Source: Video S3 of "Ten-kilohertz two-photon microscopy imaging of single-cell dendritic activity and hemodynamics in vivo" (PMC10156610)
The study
The authors build a two-photon microscope that scans with acousto-optic deflectors for very fast small-field imaging and with a resonant-galvo path for larger views. They test it on neurons and blood vessels in living mice.

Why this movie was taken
It is part of the blood-flow tests. A vessel in the auditory cortex of a head-fixed GFP-transgenic mouse is imaged through a cranial window; the text describes these dextran recordings as made in awake mice. Texas Red dextran (70 kDa), injected into the tail vein, labels the blood serum (bright); blood cells are not labelled by it. Single panel, greyscale, no printed clock or scale bar. Recorded at 10,000 frames per second (0.1 ms per original frame), slowed to 100 fps; many frames in the file appear to be repeats. The listed pixel size for this mode is 0.133 µm, so the field is about 5 by 33 µm.

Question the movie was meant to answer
Can blood-cell movement in a vessel be followed at this frame rate, and how does it proceed?

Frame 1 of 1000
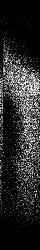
The system is a small blood vessel in the auditory cortex of a living mouse, where red cells carry oxygen past neurons in a stream of plasma. Texas Red dextran of 70 kDa is generally too large to cross an intact blood-brain barrier, so it stays in the plasma. Red cells exclude it and appear as moving shadows. In other mouse cortex studies, capillary red cells travel at roughly 1 mm/s, about 0.1 µm per original frame here, and several times faster in arterioles. The experiment asks whether cells can be followed continuously through this short stretch instead of jumping past between frames.

At this instant the lumen is perfused with labelled plasma. Plasma fills one end and runs down one side, beside an elongated dark zone about 2 µm wide and over 10 µm long. A mouse red cell is about 6 µm across and 2 µm thick, so the zone is probably more than one cell in line, or a cell stretched by flow, though an unlabelled gap beside the lumen would also look dark. Movement would separate these. The oblique upper limit of the plasma may be the vessel wall, but signal also fades toward both ends of the scan. Photon noise hides cell outlines, and one frame cannot give flow direction or speed.

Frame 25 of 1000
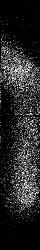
Red cells are probably passing through the plasma, leaving faint shadows that move along the lumen. One dim band starts in the half of the vessel away from the oblique plasma boundary and shifts toward that boundary. Brighter plasma follows, and a second band repeats the course, lying about 3-4 µm further along at each sampled step. The bands are dim rather than black, as expected if a cell occupies only part of the focal depth and labelled plasma above or below it still contributes. The spacing of roughly 10 µm suggests separate cells or small groups, though noise hides their outlines. Direction is provisional because similar bands can be mismatched, and the file's time base is uncertain, so speed is not yet reliable.

The long dark zone stays in place while these bands pass, so the earlier reading of it as cells in line is now unlikely. It is more probably unlabelled tissue beside the lumen, perhaps inside a bend, although a stationary cell is not excluded.

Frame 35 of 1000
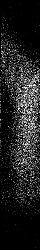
Blood probably keeps flowing toward the oblique plasma boundary, carrying a stretch of cell-poor plasma between red-cell shadows. At the start, labelled plasma is brightest near that boundary and again near the opposite end, with a dim band between. The dim band then shifts into the bend, so plasma there darkens, while the brighter plasma behind it advances into the middle of the lumen. The far end dims last, probably as another cell or small group enters. Because one end of the lumen brightens as the other dims, a change in overall illumination or dye level is an unlikely cause.

This repeat of the course strengthens the flow direction. The dim regions are now roughly 15 µm apart, wider than the earlier estimate of 10 µm, so red cells probably arrive at uneven intervals, as is common in cortical microvessels. The dark zone beside the lumen stays put, which further favours unlabelled tissue. Single cells still cannot be outlined, nor speed trusted.

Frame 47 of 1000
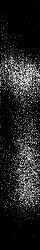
A red cell or tight group is probably travelling along the lumen toward the bend, between two stretches of labelled plasma. The suspected shadow from the far end in the last note now crosses into mid-lumen. It deepens there and spans the visible lumen, while plasma ahead is confined to the bend and fresh plasma refills the lumen behind. The shadow is about 5-6 µm long, close to one mouse red cell, though a tight cluster would look the same. Its darker core suggests the cell fills more of the focal depth than the earlier, fainter ones.

Partway through, both bright stretches and the outer signal limits jump backward by roughly 2 µm. The same jump has come every ten file frames since the start, with the whole image creeping forward in between, so it is an artefact of scan timing and not flow reversal. Apart from it, the shadow advances smoothly at about 1 µm per file frame with no other shadow near enough to be confused with it. At 0.1 ms each that would be about 10 mm/s, improbably fast for a capillary, so the nominal timing is doubtful.

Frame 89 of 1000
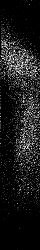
Blood keeps flowing toward the bend, with two more red-cell shadows probably crossing in succession. After a moment when labelled plasma fills the lumen almost evenly, a broad shadow appears in the far half, reaches mid-lumen and fades near the bend. Another then follows the same path, and by the end a third dim stretch occupies the far end, about 12 µm behind. This repeated order and uneven spacing fit separate cells or small groups.

Apart from the recurring scan jump, the shadows keep to about 1 µm per file frame along the straight lumen. Taken literally that is about 10 mm/s. A wider, faster vessel such as an arteriole is an unlikely explanation: plasma signal peaks inside the field and has fallen to about half by its cut edge, so the lumen is only about 3 µm wide, a capillary width. Red cells in awake mouse cortical capillaries have been measured at 0.11-3.63 mm/s (PMC6636997), so the file's clock, not the vessel, is probably at fault.

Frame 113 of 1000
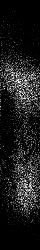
The vessel keeps carrying red cells toward the bend at a steady speed, with plasma stretches between them. The shadow left at the far end last time crosses mid-lumen and reaches the bend's entrance. As it gets there, another shadow occupies the far end, about 12 µm behind, and follows the same course to mid-lumen while labelled plasma refills behind it. Apart from the recurring scan jump, each advances about 4 µm per four file frames. This smooth progress shows that the shadows are being followed correctly.

The two shadows reach mid-lumen about 18 file frames apart. Such clear, separate shadows, each about one red cell long, fit cells in single file through a capillary. Taken literally the pace is still about 10 mm/s, too fast for such a narrow vessel, so the true timing remains unresolved.

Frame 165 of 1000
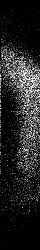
A cell-poor stretch of plasma now passes through the vessel after more red cells probably round the bend. Their shadow enters at the far end, lengthens to about 10 µm or more, probably two or more cells close together, then crosses mid-lumen and separates plasma already in the bend from fresh plasma behind. The outer bend then dims as the lumen refills, which suggests that the vessel continues around it. Apart from the scan jump, the shadow advances about 1 µm per file frame along the straight lumen, the same pace as before.

Plasma then fills most of the roughly 20 µm visible lumen, until the far end dims again about 43 file frames after the last entry. Several earlier gaps were about 16, so cells arrive irregularly although they travel at a steady speed. In other microvessels, uneven sharing of cells at upstream branches creates such gaps; that is probably the cause here, and would make local oxygen supply pulsatile.

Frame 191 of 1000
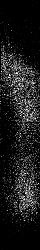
After the cell-poor stretch, the vessel probably carries a closer series of red cells. The shadow waiting at the far end crosses mid-lumen and reaches the bend's entrance while labelled plasma refills behind it. A second, fainter shadow follows the same path, and a third has just reached mid-lumen, leaving bright plasma behind. They arrive about 9-11 file frames apart and lie roughly 8-10 µm apart, compared with the 16- to 18- and 43-frame gaps seen before. Each is about 4-7 µm long, close to one red cell. Plasma signal in the bend falls as the series arrives, as expected if cells displace labelled plasma.

Local haematocrit therefore probably swings within a few tens of file frames, while speed stays at about 1 µm per file frame. The scan jump recurs at nearly the same interval as these shadows, but it does not create them: neighbouring shadows lie side by side in the same frames, and each can be followed across several jumps.

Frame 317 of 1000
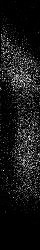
Red-cell loading in the vessel swings strongly, with the densest stretch of the movie so far. Soon after the close series, labelled plasma fills almost the whole visible lumen. A long dim train then enters at the far end, replaces that plasma and pushes the remaining bright stretch into the bend. The train takes about 48 file frames to pass mid-lumen, so it is probably 45-50 µm long, far more than one red cell and longer than the visible lumen. Faint paler gaps inside it suggest many cells in close file. As its last part rounds the bend, the bend loses most of its signal while a bright plasma slug enters behind. By the end, a narrower shadow lies near the bend's entrance, with plasma behind it.

Both ends of the train travel toward the bend at the usual pace of about 1 µm per file frame, so a change in dye, excitation or focus is an unlikely cause, and so is a slow, plugging white cell. The dark zone beside the lumen persists throughout, further favouring unlabelled tissue over a lodged cell.

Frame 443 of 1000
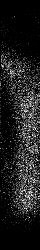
The vessel continues to carry alternating cell-poor plasma and red cells, with no stall but probably a mild slowing. Labelled plasma nearly fills the visible lumen twice. Between those moments a series of separate shadows enters about 10-20 file frames apart. As the first arrives, plasma is brightest in the bend while the far half is dim for about 9 µm; these opposite changes at the two ends again argue against a general change in dye or excitation.

The shadows keep moving toward the bend, but late in the interval their pace along the straight lumen falls to about four-fifths of its usual value. The fall develops gradually over several cells, so it is probably a change in flow and not one delayed cell; its cause is not visible.

Taken literally the interval lasts about 13 ms, or ten times that if the file's clock is wrong; either is shorter than the seconds-long vessel responses to neuronal activity known from other work. Lumen width shows no clear change, so uneven cell arrival remains the likelier explanation for the changing signal.

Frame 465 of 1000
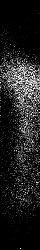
The vessel probably passes one red-cell shadow into the bend, then a longer cell-poor plasma stretch, before another group of cells enters. The first shadow, only about 2-3 µm long, lies at the bend's entrance between plasma already in the outer bend and plasma refilling the straight lumen. It moves into the bend and fades as that plasma follows. The far half then dims progressively, starting at the far end, and by the close about 10 µm of it is dim while the bend is at its brightest in this interval. Opposite changes at the two ends again point to uneven cell loading.

This closer sampling again supports flow toward the bend. Allowing for whole-image shifts, the first plasma edge advances only about 2-3 µm in seven file frames, slower than before. That could be real slowing, but the vessel may turn out of the focal plane here and foreshorten the motion, and the edge is blurred. The dark zone beside the lumen stays put.

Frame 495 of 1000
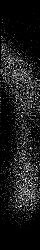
The vessel probably carries the cell group seen last time into the bend, followed by a plasma slug and a longer train of red cells. Labelled plasma refills the far end behind the group, and the bend dims as it arrives. The slug then crosses mid-lumen into the bend while a second shadow follows. This lengthens until about 14 µm of the straight lumen is dim, probably several unresolved cells, before fresh plasma refills the far end.

Allowing for whole-image shifts, plasma edges advance roughly 5-7 µm per five file frames along the straight lumen but only about 3 µm near the bend. Because the two rates occur together, the slower movement in the last note was probably local, not a general slowing of flow. The vessel tilting out of focus would foreshorten the motion; a wider lumen or a side branch there would genuinely slow the blood. These frames cannot separate those.

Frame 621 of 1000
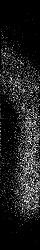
The vessel keeps carrying red cells in short, uneven groups separated by plasma. Labelled plasma in the bend and at mid-lumen first brackets a shadow about 3 µm long at the bend's entrance. Three separate shadows then pass about 12-14 file frames apart, followed by a longer dim stretch of roughly 14 µm, probably two or more cells. A plasma slug almost fills the lumen behind it, and three more separate shadows follow. By the end about 14 µm of the straight lumen is bright while the bend is dimmer, as the last of these rounds it with a cell-poor slug behind.

The shadows all move toward the bend at about 1 µm per file frame. Taken literally, the interval is about 13 ms, an eighth of an awake mouse's heartbeat as known from other work; if the file's clock is tenfold wrong it would span about one whole beat, so a cardiac effect can be neither shown nor excluded. The bend's inner corner ends nearer the far end, mostly because of the recurring scan shift.

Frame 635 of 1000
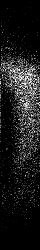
The vessel now carries the cell-poor plasma slug from the last note into the bend, with another red-cell group probably entering behind it. The bend is at first dimmer than the straight lumen, as if the previous cells still occupy it. It then fills with labelled plasma while the straight lumen stays bright, so the slug briefly spans nearly all the visible vessel. Only afterwards does the far end darken, and by the close about 7 µm of it is dim while the bend is brightest. That order supports the earlier reading of a group leaving ahead of the slug, and again favours flow toward the bend.

Apart from the scan jump, the slug's front advances only about 4 µm in eight file frames near the bend, while its rear covers about 6 µm in six along the straight lumen. Both edges are blurred, but the twofold difference supports slower apparent movement at the bend. The inner corner drifts about 2 µm and returns together with the signal limits, which makes image shift likelier than vessel movement.

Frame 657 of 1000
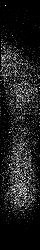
The cell group that entered last time probably crosses the straight lumen and begins to round the bend, with a second, fainter red-cell shadow close behind. As the first shadow reaches mid-lumen, labelled plasma refills the far end. The plasma ahead of it withdraws into the outer bend and dims, as expected if arriving cells displace it. The second shadow then follows, and by the end it is just past mid-lumen with a bright plasma slug about 8 µm long behind it. The first shadow shortens from about 9 µm in mid-lumen to about 3 µm in the bend, because its front slows there before its rear does. Bunching of this kind fits the local slowing or foreshortening suggested earlier.

During the passage the whole straight vessel also shifts sideways by about 1 µm over some 15 file frames, bringing its outer wall into view. Both walls move together, so this is probably tissue movement and not a change in diameter. The lumen now measures about 3.3 µm across, which fits a capillary with cells in single file.

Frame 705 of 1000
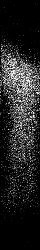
The vessel probably clears the close pair into the bend, carries one further red-cell group through, and takes in another at the far end. The second shadow of the pair reaches the bend's entrance as labelled plasma refills the straight lumen behind it. That plasma brightens the bend while the far end darkens, then refills as the new group crosses mid-lumen and nears the bend. A longer plasma slug then spans nearly the whole visible vessel, before the far half dims again with the bend at its brightest, about 32 file frames after the previous entry.

Allowing for a whole-image shift of roughly 2 µm that comes and goes, the middle shadow advances about 8-9 µm in eight file frames along the straight lumen, but only 3-4 µm in the next eight near the bend. It also shortens from roughly 7 µm to 4-5 µm. This repeats the earlier bunching, supporting local slowing or foreshortening there, although the blurred edges still cannot separate the two.

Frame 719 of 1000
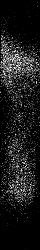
The red-cell group that darkened the far half last time probably crosses the straight lumen to the bend's entrance, pushing the long plasma slug ahead of it into the bend. The dim region lengthens to roughly 10 µm, with its darkest part at the front and a fainter stretch behind. That is too long for one undeformed mouse red cell and would fit a leading cell or tight cluster trailed by others. Labelled plasma then refills the far end, and the slug held in the bend shortens and dims last.

Allowing for a whole-image shift of about 2 µm partway through, the front of the group advances about 8 µm in the first seven file frames but only about 2 µm in the next seven, as it nears the bend. The plasma behind keeps moving, about 3 µm in the final two frames, and the shadow shortens to about 7 µm. Bunching again without a general slowdown supports a local cause at the bend, either true slowing or foreshortening.

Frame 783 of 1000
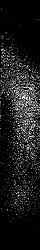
The vessel probably delivers the bunched group into the bend and then carries three shorter red-cell shadows in fairly even succession. As the group rounds the bend, the plasma there dims while labelled plasma refills the straight lumen. The new shadows then cross about 12-14 file frames apart, each about 5-6 µm long in mid-lumen, close to one red cell, and shorter near the bend. The last of them reaches the bend's entrance at about 3-4 µm long, with a long plasma slug behind. By the end this slug has shortened to about 9 µm next to the bend, and the far end dims for about 7 µm as more cells probably enter.

Each shadow can be followed along the straight lumen at about 1 µm per file frame, within the earlier range, so there is no sign of a general slowdown. The vessel begins to shift back sideways toward its earlier position near the end, again with both walls moving together.

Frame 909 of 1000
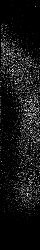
The vessel delivers another long train of red cells and then returns to shorter groups and plasma, without any lasting change in loading or flow. The cells entering last time prove to be the front of the train, which dims the whole straight lumen and takes about 24 file frames to pass mid-lumen, so it is probably about 25 µm long. Labelled plasma refills behind it, and a slug of about 13 µm then occupies the straight lumen while the bend is dim. A close series of three fainter shadows follows about 8-12 file frames apart. Plasma then nearly fills the lumen and brightens the bend, before another train of about 16 µm and one further shadow enter. This late strong signal makes progressive dye loss unlikely.

All these shadows move toward the bend at about 1 µm per file frame. Early in the interval the vessel completes its sideways return, carrying the outer wall mostly out of the field again. Because its inner wall moves with it, this is tissue or image movement and not a change in diameter.

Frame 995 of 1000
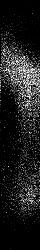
The vessel probably delivers several more red-cell shadows into the bend, separated by plasma slugs, with no sign that flow stalls or reverses before the recording ends. Labelled plasma first fills most of the lumen, then brackets a shadow about 4-5 µm long just before the bend. The slug behind it reaches the bend next, while the far end dims as more cells probably enter. These reappear as a narrower shadow at the bend's entrance, then the bend dims as plasma fills about 15 µm of straight lumen. Finally that slug brightens the bend, and a shadow of roughly 6-9 µm follows with plasma refilling behind.

Apart from the scan jump, the shadows advance about 1 to 1.2 µm per file frame along the straight lumen, the upper end of the range seen so far, and they can be followed without mismatch. Overall, the movie supports following single cells or small groups through this capillary, with uneven loading at a roughly steady pace; exact cell outlines and true speed remain uncertain.

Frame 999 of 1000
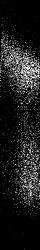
The vessel probably carries the last red-cell group on toward the bend, with labelled plasma refilling the straight lumen behind it. The shadow's front reaches the bend's entrance, and the plasma ahead is pushed back into the bend. The fresh plasma behind lengthens from about 5 to 9 µm. The sequence ends with the group still in transit, so its passage around the bend is not recorded.

Apart from the slow scan drift, the shadow's rear advances about 4-5 µm over four file frames, near the earlier pace, but its front only about 2-3 µm. The shadow therefore shortens from about 9 to 7 µm, repeating the bunching seen before as cells slow or tilt out of focus near the bend. The rear moves about equally in the first and second halves of this short interval, so the final group shows no pause or surge. Literal speeds should still not be read as true velocities while the file's clock is in doubt.

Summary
This narrow cortical vessel, about 3.3 µm across and so probably a capillary, carries red cells through plasma labelled with Texas Red dextran. Cells exclude the dye, so they probably appear as moving dim shadows, about 6 µm long in mid-lumen. Taken literally, the 1000 frames span about 100 ms, but that clock is doubtful.

Shadows travel along the straight lumen toward the bend, with plasma refilling behind them. Separate cells cross about 8-24 file frames apart early on (to frame 129). A cell-poor plasma stretch follows (frames 131-167), then a closer series (to frame 203). A long train, probably 45-50 µm of closely spaced cells, passes mid-lumen at frames 229-275. Single shadows, shorter trains (frames 549-561, 707-719, 785-807 and 887-901) and plasma slugs alternate thereafter. One shadow is still in transit at frame 999.

No stall or reversal was seen. The pace was slowest near frames 410-450 and fastest near 940-970, about a fifth either side of the mean. The vessel shifted sideways by about 1 µm from about frame 635 to 810. The dark zone beside the lumen persists, so it is probably unlabelled tissue. Plasma stays bright late, arguing against dye loss.

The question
Yes, at the sampling of this file. At least 45 shadows can be followed continuously along the straight lumen at about 1 µm per file frame, slowing to about 0.4 near the bend. Most have the length of one red cell and pass in single file; longer ones are probably unresolved groups.

The movie does not resolve cell outlines or give true speed. Photon noise hides the outlines. The whole image also drifts by about 2 µm and jumps back every ten file frames, a scan-timing artefact that must be removed before measuring speed. Original frames with timestamps would settle the speed.

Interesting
1. Red-cell loading is uneven: gaps between arrivals range from about 8 to over 40 file frames, and trains occupy up to 48. Unequal sharing at upstream branches could make oxygen delivery pulsatile. I am confident of the unevenness, not its cause. Imaging the upstream branch with labelled red cells would test it.

2. Shadows shorten and slow at the bend throughout the movie. Cells may slow at a wider section or side branch, or the vessel may tilt in depth and foreshorten the motion. Confidence is high for the pattern, low for real slowing. A three-dimensional vessel stack and speed measured along its centreline would separate these.

3. Literal timing gives about 10 mm/s and 450 cells per second. In awake mouse cortex, capillaries carried 2-154 cells per second at 0.11-3.63 mm/s (PMC6636997). If each file frame spans about 1 ms instead, the values become about 1 mm/s and 45 cells per second, both typical. A companion recording with the same frame size repeats a similar scan slip about every 100 frames, against ten here, which would also fit a tenfold thinned or averaged file. Confidence in this is moderate; raw timestamps would decide it.

